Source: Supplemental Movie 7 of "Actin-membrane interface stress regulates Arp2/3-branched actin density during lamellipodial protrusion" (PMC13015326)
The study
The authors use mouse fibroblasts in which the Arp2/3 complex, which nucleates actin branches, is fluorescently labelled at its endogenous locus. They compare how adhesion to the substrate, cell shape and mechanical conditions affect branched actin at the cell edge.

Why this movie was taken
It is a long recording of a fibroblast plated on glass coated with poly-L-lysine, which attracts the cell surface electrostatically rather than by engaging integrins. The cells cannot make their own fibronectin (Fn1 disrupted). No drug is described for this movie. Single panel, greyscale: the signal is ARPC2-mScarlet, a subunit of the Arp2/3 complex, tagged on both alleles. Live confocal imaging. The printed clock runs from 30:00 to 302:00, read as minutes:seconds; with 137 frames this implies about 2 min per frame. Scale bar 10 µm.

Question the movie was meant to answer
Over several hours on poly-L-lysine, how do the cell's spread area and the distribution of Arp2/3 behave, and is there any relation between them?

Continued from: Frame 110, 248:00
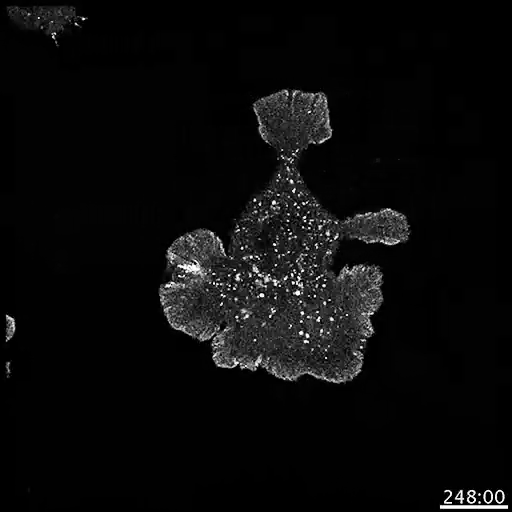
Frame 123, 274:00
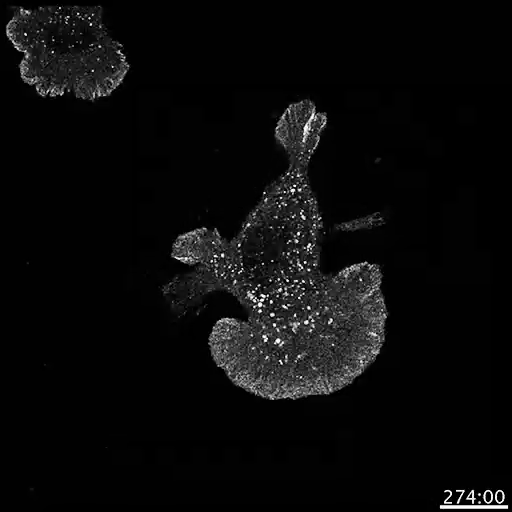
The fibroblast is polarising: one broad front takes over as most other protrusions shrink or fail. Its lower lobes merge, briefly re-split by a cleft at 262 minutes, and form a continuous crescent by 266. This front, about 26 µm wide, advances about 2–3 µm overall and persists to 274, so my view that protrusions fail to consolidate no longer holds here.

Arp2/3 fills the crescent and rises toward its margin as a wide, finely streaked band, consistent with a deep branched network. Smooth, weakly rimmed edges deepen on both sides, probably under contractile tension that confines protrusion to the front; competition for Arp2/3 or its activators could also contribute.

The right paddle thins to a dim bar by 266 and appears cut off by 270. The lower-left lobe, still rimmed at 270, is a dim, ragged remnant at 274, probably peeling. The top lobe splits and narrows, then partly rebuilds. Spread area has probably fallen, so a stronger Arp2/3-rich front need not mean a larger cell. The neighbour's body also moves into view behind its lobes.

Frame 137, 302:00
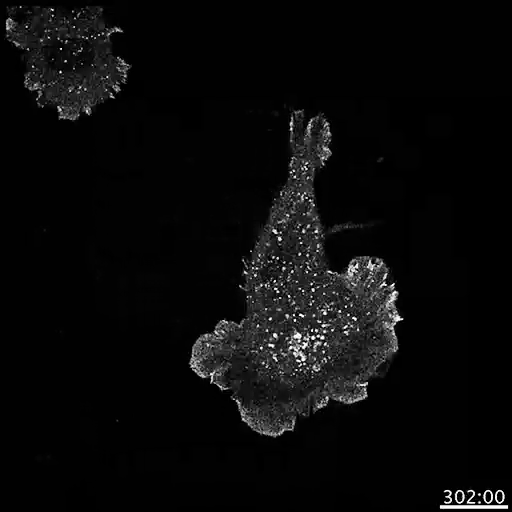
The fibroblast holds its polarised shape, but its broad front loses coherence. Shallow Arp2/3-rich seams notch the crescent from 278 minutes, and it becomes a smooth arc again by 292. By 298 it is dividing into lobes, and by 302 these are separate; one reaches about 5 µm beyond the 274-minute edge. The consolidation I described was therefore temporary, although the front keeps moving.

As the lobes separate, Arp2/3 concentrates near their margins and an Arp2/3-poor belt reappears behind the lower edge, probably a rebuilt lamella or a thinned sheet. Puncta shift toward the front, suggesting the cytoplasm follows it.

Elsewhere, the left lobe stays Arp2/3-filled until 292, is a faint remnant at 298 and then disappears. The top lobe splits into prongs on a tapering, tail-like body, probably under tension. Area changes little or rises slightly, remaining well below its early peak. Across the movie, larger area mostly accompanied narrower edge Arp2/3, and smaller area wider, diffuse lobes; this is correlation, not proof of cause.

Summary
In this fibroblast, Arp2/3-driven protrusion competes with retraction, probably from myosin pull and membrane tension, on a surface that limits integrin grip. At 30 minutes the cell is a lobed disc of about 635 µm² with a broad marginal Arp2/3 zone. It spreads fastest between 54 and 62 minutes, passes twice its starting area by about 60, and reaches a plateau that peaks near 88 minutes at about 1,530 µm², 2.4 times the start. From 54 minutes, broad sheets carry Arp2/3 mainly as a thin rim, with diffuse signal and an Arp2/3-poor belt behind.

The sheets split from about 80 minutes; after 88 the rim weakens, and by 104–112 the perimeter is fragmented and area is falling. Until about 168 minutes lobes mostly fail and refill within minutes while area keeps slipping. Fewer, wider, Arp2/3-filled lobes dominate by 188, while from 194 some edges become smooth, concave and weakly rimmed. Between 248 and 274 minutes the cell polarises, with one broad front and a tapering rear. The front divides into lobes by 302, when area is about 14% above its 30-minute value.

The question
Largely answered for this cell. Spread area rises, peaks at about 84–90 minutes, then declines to about 680–720 µm² after 270. Arp2/3 placement changes inversely: averaged around the edge, its band narrows from nearly 2 µm at 30 minutes to about 0.9 µm at 66–88, and widens to about 2 µm or more around 274. Across all frames band width falls as area rises (rank correlation about −0.8). Because the broad pattern occurs at small area both early and late, elapsed time or bleaching alone explains it poorly.

The match is loose. Minute-to-minute changes are only weakly related, and at the same area the late cell has more Arp2/3 behind its rim than the early one, so history matters too. One cell shows inverse correlation, not cause. In the study's companion recordings, a fibroblast on fibronectin about doubles its area, keeps most of that gain for the 70 minutes recorded, and has a thin rim, which fits the same relation.

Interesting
1. The fibroblast polarises late without an added adhesive ligand. Contractile, Arp2/3-poor sides may confine protrusion to one front. The shape change is clear, the mechanism a guess. In companion recordings on poly-L-lysine, a cell given a myosin inhibitor spreads about sixfold with narrower edge Arp2/3 while a vehicle-treated one does not enlarge, so myosin probably limits area; paxillin streaks in the vehicle-treated cell hint at residual adhesions. Imaging myosin light chain with ARPC2 during polarisation, and fibronectin and active-integrin staining, would test this.

2. Some lobes lose their Arp2/3 rim before collapsing (106–112, 270–276, 292–298 minutes), yet some thin fingers stay out and refill (160–168). Branching loss may trigger withdrawal, while attached tips seed regrowth. After 170 minutes weakly rimmed edges retreat far more often in the next 2 minutes than strongly rimmed ones; between 70 and 170 minutes they scarcely differ, so this is not a general rule, and lifting could dim rims. Faster imaging of ARPC2 with WAVE and a membrane marker, with interference reflection for contact, would test it.

3. Arp2/3 puncta persist, and the brightest gather behind the front by 298–302. As a whole they mostly move with the cell body, so the clustering, not the forward shift, is the notable part. WASH activates Arp2/3 on endosomes (PMC8047104), so clustered endosomes are one candidate; their identity is uncertain, and WASH, clathrin and endosome markers would test it.

